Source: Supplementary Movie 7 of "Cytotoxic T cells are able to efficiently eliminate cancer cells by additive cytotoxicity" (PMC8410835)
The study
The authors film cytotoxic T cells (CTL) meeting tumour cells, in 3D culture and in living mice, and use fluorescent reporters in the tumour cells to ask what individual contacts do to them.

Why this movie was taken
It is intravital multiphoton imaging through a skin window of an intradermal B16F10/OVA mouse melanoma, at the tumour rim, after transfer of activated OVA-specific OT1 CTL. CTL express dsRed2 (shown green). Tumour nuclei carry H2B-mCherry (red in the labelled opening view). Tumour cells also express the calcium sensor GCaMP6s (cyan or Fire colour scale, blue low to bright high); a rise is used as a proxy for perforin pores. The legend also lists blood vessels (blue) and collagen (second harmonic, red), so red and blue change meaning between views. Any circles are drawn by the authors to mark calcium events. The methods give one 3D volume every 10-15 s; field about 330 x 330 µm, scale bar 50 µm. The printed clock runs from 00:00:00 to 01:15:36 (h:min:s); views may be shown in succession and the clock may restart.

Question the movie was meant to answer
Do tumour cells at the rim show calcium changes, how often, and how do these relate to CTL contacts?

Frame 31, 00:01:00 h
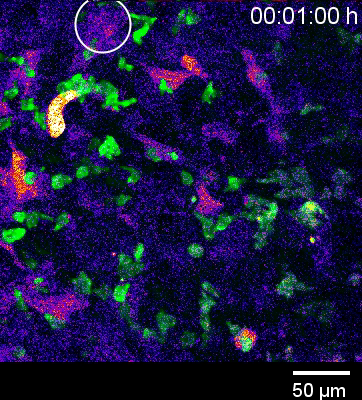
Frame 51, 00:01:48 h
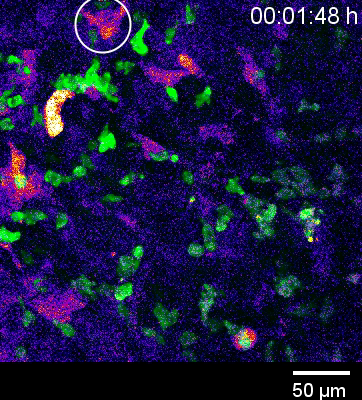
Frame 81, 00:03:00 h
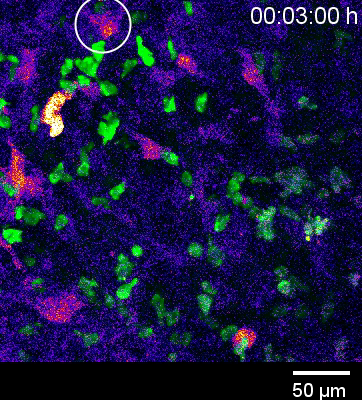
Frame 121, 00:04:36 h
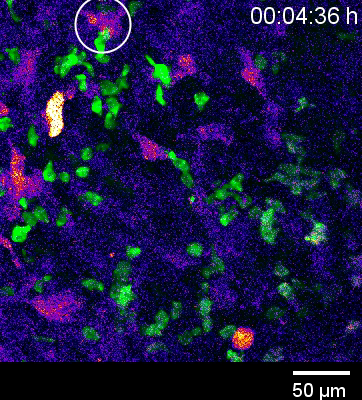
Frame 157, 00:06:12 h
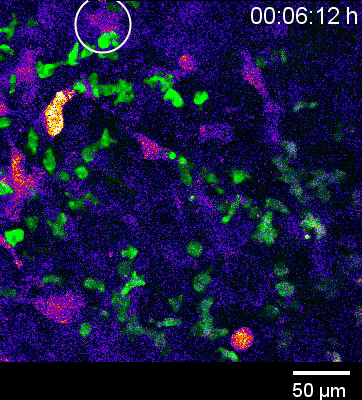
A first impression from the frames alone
Calcium events are concentrated in a few tumour cells that fire repeatedly. Seen: most pulses come from about five cells that each fire more than once, while many tumour cells touched by CTL stay silent. The cell circled at 1:06:24 is the main one-off. Inference: events falling at random on contacted cells should spread more widely. The clustering could reflect excitable cells, targets that are easier to recognise, CTL attracted back to earlier targets, or high reporter expression making only some cells visible.

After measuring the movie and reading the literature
A few tumour cells take repeated calcium hits
In one movie of a mouse melanoma edge, 2 of 16 measured tumour cells clearly flash with calcium three or more times near T cells, but it is unproven that these cells are special, because only cells with a visible sensor can be compared and there are few events.

At this melanoma rim, many T cells crawl over a dense field of tumour cells, and few tumour cells show a calcium rise. The first reader saw about five cells firing repeatedly. I confirm two firm repeaters among 16 marked cells, in one movie. No test here can say why they repeat: there is no in vivo control without T cells or perforin, contact is seen only in 2D, and sensor expression is not measured.

The movie has a trap. Where a green T cell lies over a tumour cell, the displayed calcium signal drops to about a fifth, so a passing T cell imitates a fall and a pulse. I masked T-cell pixels, corrected drift and recounted.

The lower cell of the left pair brightens near 10.8, 27.6, 38.6 and 56.6 min, with T cells touching or close; the authors did not circle it. The top circled cell fires at 1.6, 4.8 and 25.2 min, probably also 27.6. Three more cells pass a looser automatic rule but were not verified. The bright cell with the process saturates; one flash is clear. The cells circled near 13 and 67 min are essentially single events.

Is this more than chance? Against all 174 nuclear regions, yes: 16 repeat pairs, 1.4 expected, although 9 pairs come from two suspect groups. Among 14 visible cells the evidence is weak: p=0.10 or 0.04 for uniform chance, 0.22 or 0.16 weighted by contact, about 0.5 with baseline added. That run found only one or two of the lower-left cell's four pulses. With four, observed pairs would be 14 against about 9.4 expected from contact; I did not rerun the probability, so the result is fragile.

Other results also cut against a simple account. Events follow baseline signal (0.27) but not contact (0.07, p=0.36). Two strong single pulses came from dim cells, and two visible, well-touched cells had none. Of 19 events in the looser run, 16 had a T cell within reach and 3 did not.

The paper already says few rim cells are hit, and Fig. 6i plots cells with none, one or several events. My reading of its bars exceeds a simple Poisson in both regions, but unequal contact could do that too. The nearest other paper I opened, in liver, reports uneven calcium responses to several T cells.

Seen: repeated hits on two cells, a pattern already in the source. Untested: whether visibility, shared contacts, excitability or a hit-prone subset causes it. Visibility with repeated hits per contact is my best guess, at about even odds.

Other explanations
1. Hit-prone tumour cells, by antigen, membrane repair or perforin sensitivity (about 20%). For: two repeaters beside contacted silent cells; no correlation of events with contact; Fig. 6i bars, read by eye, exceed a one-rate Poisson (edge about 5% against 2.4%, invasion about 41% against 15%). Against: contact-weighted p=0.16-0.22 in visible cells; unequal contact would also produce the Fig. 6i excess; antigen and MHC not measured.

2. Excitable cells, not CTL hits (about 15%). For: paper reports spontaneous fluctuations and about 20% of events without CTL; 3 of 19 events in the looser run had no CTL within reach (K twice, E once), though K was fading from view. Against: 16 of 19 had CTL within 5 px, including 7 of 7 in the two repeaters; but these are contacted 56-70% of the time in 2D and no chance model for this association was run.

3. Display, focus or overlay artefact (about 15% for the pattern as a whole). For: CTL cover lowers the signal, the bright cell saturates, several cells brighten together near 1.0 min after a disturbed frame. Against: main repeater pulses survive masking and are visible; the one-frame displacement test flagged nothing.

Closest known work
Nearest opened: PMC8410835 (source, read in parts). Same observation as a category plot (Fig. 6i) and legend; differs in lacking a comparison with chance.

PMC7681101 (passages read): intravital FRET calcium sensor in B16-OVA with OT-I CTL in liver; 41% of tumour cells had prolonged influx, 76.3% of those contacted by more than one CTL; killing called heterogeneous. Differs: organ, sensor, prolonged influx rather than repeat counts.

PMC7669268 (abstract only): CTL engaging targets recruit more CTL by CCL3/CCL4. PMC4785227 (abstract only): melanoma cells degrade perforin at the synapse.

Left as new: only the within-movie clustering test, which is inconclusive, and four uncircled pulses in one cell.

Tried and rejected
- Loose space-time blob detector: 340 objects, many noise or movement.
- Unmasked traces: CTL overlay confounds them.
- First nuclear count: 49 of 174 regions with events, many at 0.4-1.2 min; replaced by a stricter rule ignoring the first 1.3 min. The Spearman values come from that first count.
- Automatic grouping gave 4 repeaters in 13 groups; two are suspect: (86,73) beside the saturated cell's process and (181,63) near bright cell K. The lower-left group missed 10.8 min and includes a 26.0 min event from a neighbouring region.
- Moving the lower-left region 5 px cuts its count from 4 verified to 1-2; under the strictest rule it has none and the top cell two.
- One-frame displacement test flagged no frame, but its index was negative throughout and it was not shown to detect a known shift.
- Movie 8 segments could not be assigned to cells.
- Not run: the chance model with the lower-left count corrected to four.

